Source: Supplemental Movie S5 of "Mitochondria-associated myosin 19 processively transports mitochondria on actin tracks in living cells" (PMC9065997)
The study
The authors ask what kind of motor myosin 19, a myosin found on mitochondria, is. They follow single molecules and isolated mitochondria by TIRF microscopy in living cells, on demembraned cells and on purified actin filaments.

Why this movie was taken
It belongs to the in vitro assay with purified parts; there are no cells in it. Full-length human myosin 19, made as a forced dimer with a leucine zipper (EGFP-HM19 Full LZ) and purified from HEK293T cells, carries a quantum dot (Qdot525) attached by antibodies to its C-terminal tag. Bright spots are Qdot signal. Single actin filaments are fixed to the glass; they may not be visible in this channel. ATP is 2 µM, temperature 22 °C. Captured at 10 fps and replayed at 1X. A title card comes first, then the movie, then a second version with spot trajectories from TrackMate drawn in colour. The circle is not explained. The printed clock appears to read hours;minutes;seconds;frames. No scale bar is seen in the frames supplied.

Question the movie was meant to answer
How does the position of a single labelled myosin 19 dimer on an actin filament behave over time?

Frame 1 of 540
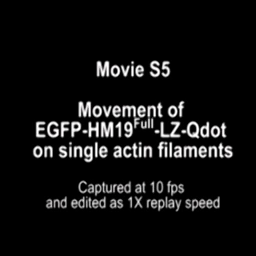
Myosin 19 is an actin motor that sits on the outer mitochondrial membrane in cells; here it has been taken out of that setting and reduced to motor, track and fuel. Each heavy chain has a motor head that binds actin and hydrolyses ATP, a light-chain-binding neck that acts as a lever, and a tail that normally anchors it to the mitochondrion. In myosins generally, ATP binding releases the head from actin, and phosphate release after rebinding is coupled to the power stroke. Earlier work described myosin 19 as plus-end directed, with heads that spend much of their cycle bound to actin.

The leucine zipper forces two heads together, so one could hold the filament while the other steps. Whether native myosin 19 is a dimer is a separate question. At 2 µM ATP, nucleotide binding is probably slow, lengthening each head's attached state and making single runs easier to follow. The Qdot on the tail reports the dimer's position: steady one-way travel would indicate processive stepping, back-and-forth wandering would suggest diffusion along actin, and a fixed spot a stalled or stuck motor.

This frame is only the title card, so no motor is visible yet; its word "movement" does not settle which behaviour occurs.

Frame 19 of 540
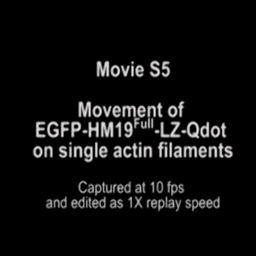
The myosin 19 dimers are still out of view: the title card only begins to fade, so this interval says nothing yet about binding, stepping or release.

The card's timing does help in reading what follows. Replay is at real speed, so any pause or advance of a Qdot will be the motor's own pace, captured every 100 ms. Human myosin 19 motor domains bind ATP at about 2.2 per micromolar per second and turn over at most about 3 times a second, slowed largely by ADP release (25 °C; PMC5599584). At 2 µM ATP a head would therefore wait about a quarter of a second for nucleotide, and a whole cycle would take roughly half a second if the tail and zipper change nothing. That is an estimate, not something seen here. Each position could then last several recorded frames, long enough for a large step to show as a jump between dwells.

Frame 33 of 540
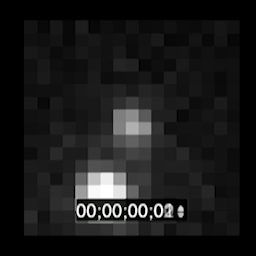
Two myosin 19 Qdot labels are now in view and both seem to be held at the surface, since each gives a compact spot; a Qdot loose in solution would probably diffuse far enough within a 100 ms exposure to smear out. What holds them is still open: heads bound to actin would look the same as protein stuck to the glass, and the filament itself cannot be seen.

One label is much brighter than the other. The brighter one may carry several Qdots or clustered motors, while the dimmer one could be a single Qdot, perhaps caught partway through a blink. Each spot's width is set by diffraction, not by the size of the dimer, so a step of a few tens of nanometres would probably shift it by less than a pixel. The clock has only just started, so this is the starting position, with no stepping or direction to report yet.

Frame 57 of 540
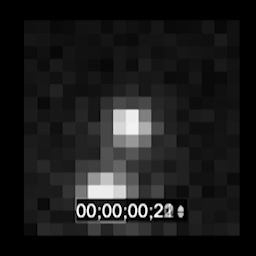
Neither labelled myosin 19 has travelled measurably yet: over well under a second, both Qdots stay held at the surface. The upper label's brightest part shifts slightly between exposures, without building up in one direction, and photon noise could produce that. The lower label also stays in place, though the clock hides part of it.

This pause does not yet mark either dimer as stalled. With the roughly half-second head cycle estimated earlier, each head would have had time for only one or two cycles. Heads waiting on actin for nucleotide and protein stuck to the glass both still fit.

The upper label brightens early and then fluctuates, probably through Qdot blinking, and now nearly matches the lower one. That weakens my earlier suggestion that the lower spot carries extra Qdots or clustered motors.

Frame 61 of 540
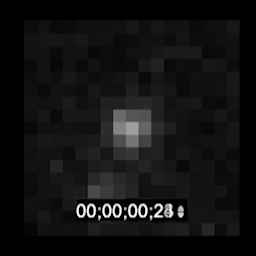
The upper myosin 19 dimer stays at its site, its Qdot dimmer but centred within about a pixel of where it was, so there is still no sign of net travel along actin. Only about a tenth of a second has passed, less than the ATP wait estimated earlier, so a head could easily spend this whole interval bound and waiting for nucleotide.

The lower label fades much more, to a faint glow in the same place. Its Qdot may have gone dark for most of the exposure, or its motor may have let go partway through; light returning at the same site would favour blinking, while lasting loss would fit detachment or a long dark state. Both labels dim together, which could be coincident blinking, but a brief change in focus or illumination could also contribute, so this drop is not evidence of release from actin.

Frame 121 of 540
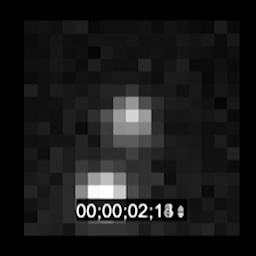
The upper myosin 19 dimer stays bound for about 1.4 s and then moves away from the lower label in two quick shifts. Its Qdot sits around one centre until the last 0.3 s or so. The light then jumps by about a sixth of the spot's width, holds there for about a quarter of a second, and jumps by about as much again. If the spot is diffraction-limited, each jump is very roughly 30 nm, though no scale is given. Each is several times the scatter within the dwell, so photon noise is a poor explanation.

A dwell followed by discrete shifts the same way along one line is what steps along actin would look like. Myosins 10 and 5a step about 31 and 36 nm (PMC3777900, PMC10990141), so the size is plausible, but brief diffusive hops or a tail swinging between two held positions could also do it.

The lower label fades nearly to background, then returns brightly at the same site, which favours blinking over detachment, although a second motor landing there cannot be excluded. The upper Qdot brightens again while the lower one is still dark, so a shared focus or illumination change does not explain that long dark period.

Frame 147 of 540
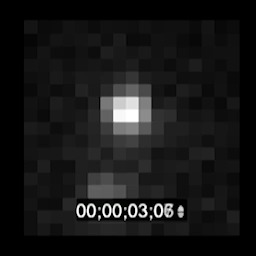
The upper myosin 19 dimer advances again, its third shift in the same direction. After the previous jump it holds for a little over half a second, with its light scattered around one centre while the Qdot brightens. In the last 0.1 to 0.2 s the light then jumps away from the lower label once more, by about as much as before.

Three similar shifts outward, separated by dwells of about a quarter and a little over half a second, fit a dimer stepping along actin with waits between steps. The dwells bracket the half-second head cycle estimated earlier. Repeated advance along one line is hard to get from a tail swivelling on a fixed head or from localisation noise. Diffusive hops that happened to go the same way remain possible, and with the filament unseen the direction cannot be tied to its plus end.

The lower label keeps its place, which argues against stage drift, although the clock hides part of it. Its Qdot fades to a faint glow over about 0.3 s while the upper one stays bright. Given its earlier return, another blink is likelier than detachment.

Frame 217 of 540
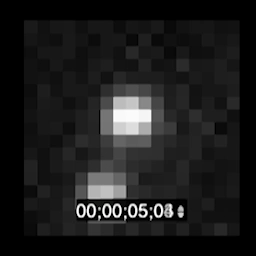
The upper myosin 19 dimer dwells at its new position for about 1.2 s, then jumps back once and holds there. The return moves its light toward the lower label by about the size of one earlier outward shift, between neighbouring exposures. It lands on the place the dimer occupied just before its last advance. The shift remains when the Qdot dims and brightens again, so blinking is a poor explanation.

This is a single reversal and does not undo the earlier progress: the dimer still sits about two shifts out from where it began. Landing on a site used before fits one backward step. In myosins V and VI, backward steps have been linked to the leading head letting go without ATP binding (PMC3601099); whether myosin 19 does this is not known from this movie. A slip with recapture, or a short diffusive hop between binding sites, could also produce it.

The lower label flickers strongly, vanishes almost completely, and returns at the same site. That again fits Qdot blinking on a motor that stays held, and shows no matching drift, although the clock hides part of it.

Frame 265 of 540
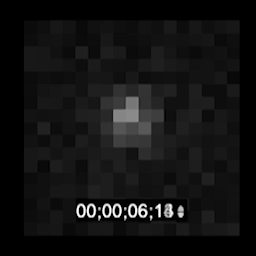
The upper myosin 19 dimer stays held for a further second or more at the site it slipped back to, with no sustained displacement. Its light wanders slightly and returns, which is no more than localisation noise or a pivoting tail would give.

This hold is long compared with the roughly half-second head cycle estimated earlier. Since the dimer has already shifted three times outward and once back, it is not simply stuck; a slow wait for nucleotide or ADP release, or cycling without net advance, would fit better. Myosin 19 heads hold ADP tightly (PMC5599584), so traces of ADP could lengthen such a wait at this low ATP.

The lower label fades, returns at the same place, then is lost just before the upper label drops to a faint glow. Paired blinks or a focus or illumination change could explain this; detachment of the lower motor remains possible until its light returns.

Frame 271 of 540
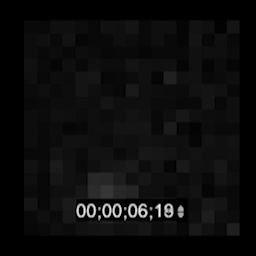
The upper myosin 19 dimer has either let go or, just as plausibly, its Qdot has gone fully dark: its light falls to background between one exposure and the next and stays there for the rest of this roughly 0.2 s interval. Release would require both heads to be off actin at once, each after binding ATP, and the dimer would then diffuse away too fast to leave a spot. A dark Qdot on a motor that is still bound would look identical. Light returning at the same site would favour blinking.

The lower label reappears faintly in its usual place as the upper one vanishes, so a shared focus or illumination loss is now a poor explanation, and detachment of the lower motor, left open before, is less likely. The swap should not be read as one motor hopping across, because both sites were lit together earlier. Nothing here shows stepping.

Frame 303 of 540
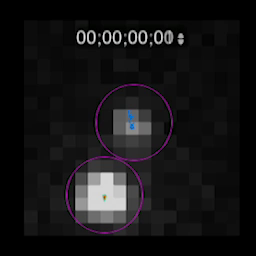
The recording has restarted from time zero, and the upper myosin 19 dimer is back at its starting place with its whole track apparently drawn already. Its reappearance is therefore not rebinding, and whether it finally detached or its Qdot went dark stays unresolved. The track is elongated, about half a spot-width long and much narrower across, and points roughly away from the lower label. The lower motor's track is a tight cluster, consistent with a motor stuck or locked in place, and it makes stage drift unlikely.

Random error should scatter roughly equally in all directions, so the elongation favours motion along an unseen filament. The positions also bunch along it, as they would if the dimer dwelled at separate sites, matching the shifts in the first showing.

The upper light starts near the end closer to the lower label, so most of the path lies ahead of it. A drawn track alone gives no order. Stepping and one-dimensional hopping between binding sites both remain possible.

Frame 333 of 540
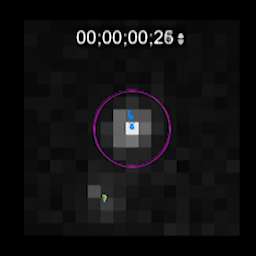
The upper myosin 19 dimer holds still at the near end of its path for just under a second. Its Qdot's light stays around one centre, with no sustained shift in either direction. The circle marking its tracked position does move toward the lower label, but the light beneath it does not follow. That move comes as the lower Qdot goes nearly dark, and a bright neighbour can push a tracked centre away from itself, so it is probably a tracking error and not a backward step.

The dimer therefore begins this recording bound and waiting. A head bound to actin while waiting for ATP or ADP release would fit, and the heads could also be cycling without advancing. Protein stuck to the glass would look the same over this interval alone, but the drawn track says this dimer does move.

The lower motor probably stays attached, because the first showing had its light return at this site after the same fade.

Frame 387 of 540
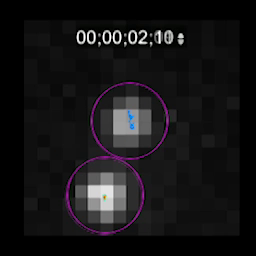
The upper myosin 19 dimer goes on dwelling at the near end of its path, then makes its first outward shift. For about 1.2 s more its light only jitters around one centre, which brings this dwell to at least 2 s from the start of the recording. About a quarter of a second before the interval of roughly 1.5 s closes, the centre moves away from the lower label by about a sixth of the spot's width, and then holds at the new place.

A step along actin after a long wait for nucleotide would produce this, and so would a short diffusive hop; one shift cannot separate them. Tail swivelling remains possible.

The lower Qdot goes nearly dark and relights at the same site, strengthening the case for blinking on a motor that stays held. It relights a few tenths of a second before the upper dimer moves, is steady while the shift occurs, and brightens strongly only afterwards without displacing the upper centre. A neighbour effect on the fit is therefore a poor explanation, and the light itself moves, which favours real displacement.

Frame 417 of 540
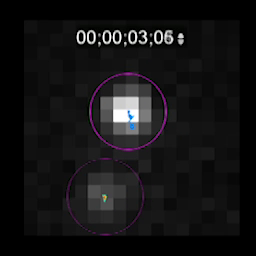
The upper myosin 19 dimer advances twice more away from the lower label while staying bound, in just under a second. The first shift comes within the opening 0.1 to 0.2 s. The dimer then holds for about half a second and shifts again in the last 0.1 s or so, which brings it to the far end of its track. Each shift is about a sixth of the spot's width, close to the one that preceded them, so the outward path is made of three similar moves in about a second.

Evenly sized moves in one direction, separated by waits of about a quarter and a half of a second, are what processive stepping at low ATP would look like. The waits sit around the half-second head cycle estimated earlier. Diffusive hops between regularly spaced binding sites could mimic it, but three in a row the same way make that less likely. A swivelling tail is a poor explanation for an advance this long.

A neighbour effect on the fit looks weak: the upper centre holds through the pause while the lower Qdot dims and relights, and the shifts show in the light itself. The lower motor keeps its place as its Qdot fades again.

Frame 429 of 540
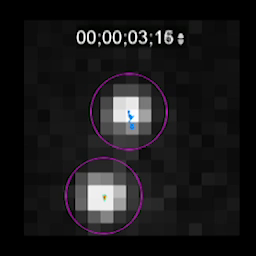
The upper myosin 19 dimer stops advancing and holds near the far end of its path for about 0.4 s, with its localised centre wandering by only a small fraction of its earlier shifts. It has neither let go nor slipped back. This dwell is close to the head cycle estimated earlier, so a dimer with at least one head on actin, waiting for nucleotide or ADP release, would fit; a pause between diffusive excursions would also fit. A freely swivelling tail now looks less likely, since it would probably jitter or average out within each exposure rather than settle at a new position.

The lower motor's Qdot flickers dimly, then relights strongly at the same site in the last exposure, again fitting a blink on a held motor. The upper centre barely responds to that jump in brightness, which further weakens the idea that a neighbour effect on the fit created the earlier displacement.

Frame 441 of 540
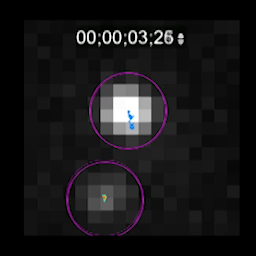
The upper myosin 19 dimer keeps its hold on the far end of its path for another 0.4 s or so, stretching this dwell to about 0.8 s. Its localised centre barely moves while its Qdot brightens, which should sharpen the localisation. Such stillness over about 0.8 s argues against continuous free sliding on actin. At least one strongly bound head fits better, since single waits for ATP or ADP release should vary widely around the half-second cycle estimated earlier, but a diffusive excursion followed by recapture is still possible. The dimer now sits at the extreme of its drawn track, so any further travel must run back toward the lower label.

The lower motor probably stays held as its Qdot flickers and then fades to a faint glow. The circle marking it shifts as the light weakens, but the light itself stays in place. That is probably a tracking error, and a caution against reading single small shifts of a marked position as steps.

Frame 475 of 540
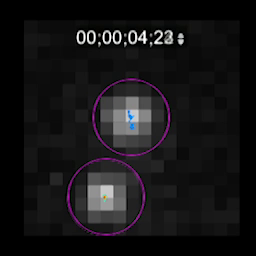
The upper myosin 19 dimer takes one shift back along its path, then holds again without being lost. It dwells near the far end for roughly another 0.4 s, making that stay about 1.3 s in all. Its centre then jumps toward the lower label between neighbouring exposures, by about the size of one outward shift, and it lands on the site it occupied before its last advance. It stays there for the remaining 0.3 to 0.4 s.

A myosin's power stroke drives it one way along actin, so the outward moves and this return cannot all be ordinary forward steps. A return of one unit to a site already used fits a single backward step well. In myosins V and VI such steps have been linked to the leading head letting go without ATP binding (PMC3601099). A slip with recapture or a short diffusive hop remains possible, and one reversal after three advances does not overturn the stop-and-go stepping seen on the way out.

The lower Qdot goes fully dark just before the jump, but the upper motor keeps its new position when that Qdot relights at the same site, so a neighbour effect is a poor explanation.

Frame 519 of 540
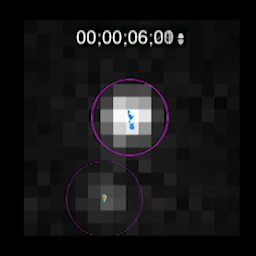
The upper myosin 19 dimer stays captured partway along its path for another 1.3 s or so, neither completing its return toward the lower label nor advancing again. Its localised centre wanders only slightly, with no clear step, even as its Qdot dims and brightens. Together with the end of the last interval this dwell lasts about 1.6 s, so the earlier jump led to a stable hold rather than continuous sliding.

At least one head is probably bound strongly to actin. A wait this long exceeds the roughly half-second head cycle estimated earlier, so slow ADP release, ADP rebinding or cycling without net advance may be holding it. After three shifts out and one back, the dimer still rests about two shifts away from where it started, so there is net travel in one direction. That fits a short, interrupted stepping run better than aimless wandering about one place, though one short track cannot settle it.

The lower motor's Qdot dims, relights, nearly vanishes and faintly returns at the same site, again consistent with blinking on a held motor.

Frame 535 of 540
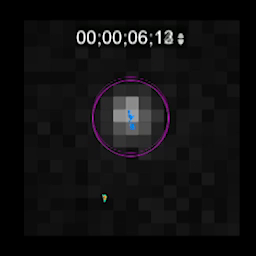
The upper myosin 19 dimer stays held in the middle of its path for another 0.4 s, stretching this dwell to about 2 s. Its centre strays by less than one of its earlier shifts, and the largest wander comes as the Qdot fades. That is probably localisation error, not a step. A long wait for ATP or ADP release, or cycling without net advance, still fits.

The lower motor's Qdot brightens, dims and goes dark at one site. The first showing had it return after this same loss, so blinking explains it better than detachment.

Over both showings of this one recording, the upper dimer made three similar moves outward, one move back, and dwelled between them, ending about two moves from its start. This resembles a short stepping run with one reversal, and with long pauses before and after it. Its later disappearance in the first showing could be release or a dark Qdot, and without a visible filament or scale the polarity and exact step size remain unsettled.

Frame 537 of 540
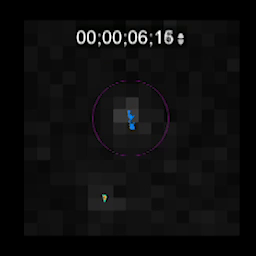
The upper myosin 19 dimer reaches the end of its visible life here, the same loss already seen in the first showing: its Qdot, already dimmed, falls within about 0.1 s to a faint glow. The glow keeps the shape of the earlier spot, and the circle around it fades too, so it is probably a blend with the previous exposure and not a half-lit Qdot.

The dimer shows no slide toward either end of its path before the light goes, so the loss does not look like the finish of a run. Release from actin after the long hold would fit, with both heads off at once, but a bound motor with a dark Qdot would look the same. The abruptness cannot separate them, and the recording ends too soon to show whether light returns.

The lower motor's Qdot faintly relights at its own site, supporting blinking on a held motor and arguing against a shared focus or illumination loss.

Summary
Myosin 19 heads bind actin strongly, release when ATP binds, and can rebind and produce a power stroke. The zipper lets one head hold on while the other is free. At 2 µM ATP, waits for nucleotide are lengthened, so pauses and shifts can be followed through the Qdot on the tail.

Two dimers appear, both held at the surface for most of the roughly 6.5 s recording, which is shown twice. By the clock, the upper dimer dwells at its starting place for about 2.1 s. It then moves away from the lower label in three similar shifts, at about 2.1, 2.4 and 3.1 s, and holds for about 1.3 s. At about 4.4 s it jumps back by one shift, onto the site it had left, and dwells there for about 2 s. Its light is lost at about 6.5 s, through release or a dark Qdot. The lower dimer stays at one site while its Qdot blinks.

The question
Partly answered. The upper dimer's position is not fixed and does not slide smoothly: it dwells and jumps along one narrow line, three moves out and one back, ending about two moves from its start. Frames 333 to 417 show the outward moves, frames 417 to 441 the hold, frames 441 to 475 the return, and frames 475 to 535 the final dwell. The elongated, clumped track in frame 303 and the steady lower motor argue against noise or stage drift. Each move is several times the scatter within a dwell, about a sixth of the spot's width, very roughly 30 nm if the spot is diffraction-limited. That is near the steps of myosins 10 and 5a (PMC3777900, PMC10990141). This is what short processive stepping at low ATP would look like, with one backward step. With one moving motor, no visible filament and no scale, polarity, exact step size and typical run length remain unsettled. The second showing is the same recording, not a repeat.

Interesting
1. The upper dimer reverses near 4.4 s by one unit and lands on a site it had used before. It could be a backward step, a slip with recapture, or a brief hop while weakly bound. In myosins V and VI, backward steps have been linked to the leading head letting go without ATP (PMC3601099). I am confident the displacement is real, unsure of its cause. Polarity-marked filaments and backward-step rates measured across ATP concentrations would separate these.

2. The dwells are uneven: at least 2 s, about 0.25 s, about 0.6 s, about 1.3 s and about 2 s. Measured rates for the human motor domain predict an ATP wait near 0.25 s and a head cycle near 0.5 s (PMC5599584), so the short dwells fit and the long ones do not. Its tight ADP binding may hold the heads, or some cycles may give no net advance. Confidence is low with so few dwells. Dwell distributions across ATP, with ADP added or removed, would test this.

3. The lower dimer never travels. It may be stuck to glass, locked on actin, or held inactive by its tail. I am fairly sure it is immobile, not why. Imaging actin, washing in high ATP and comparing a tailless dimer would tell.

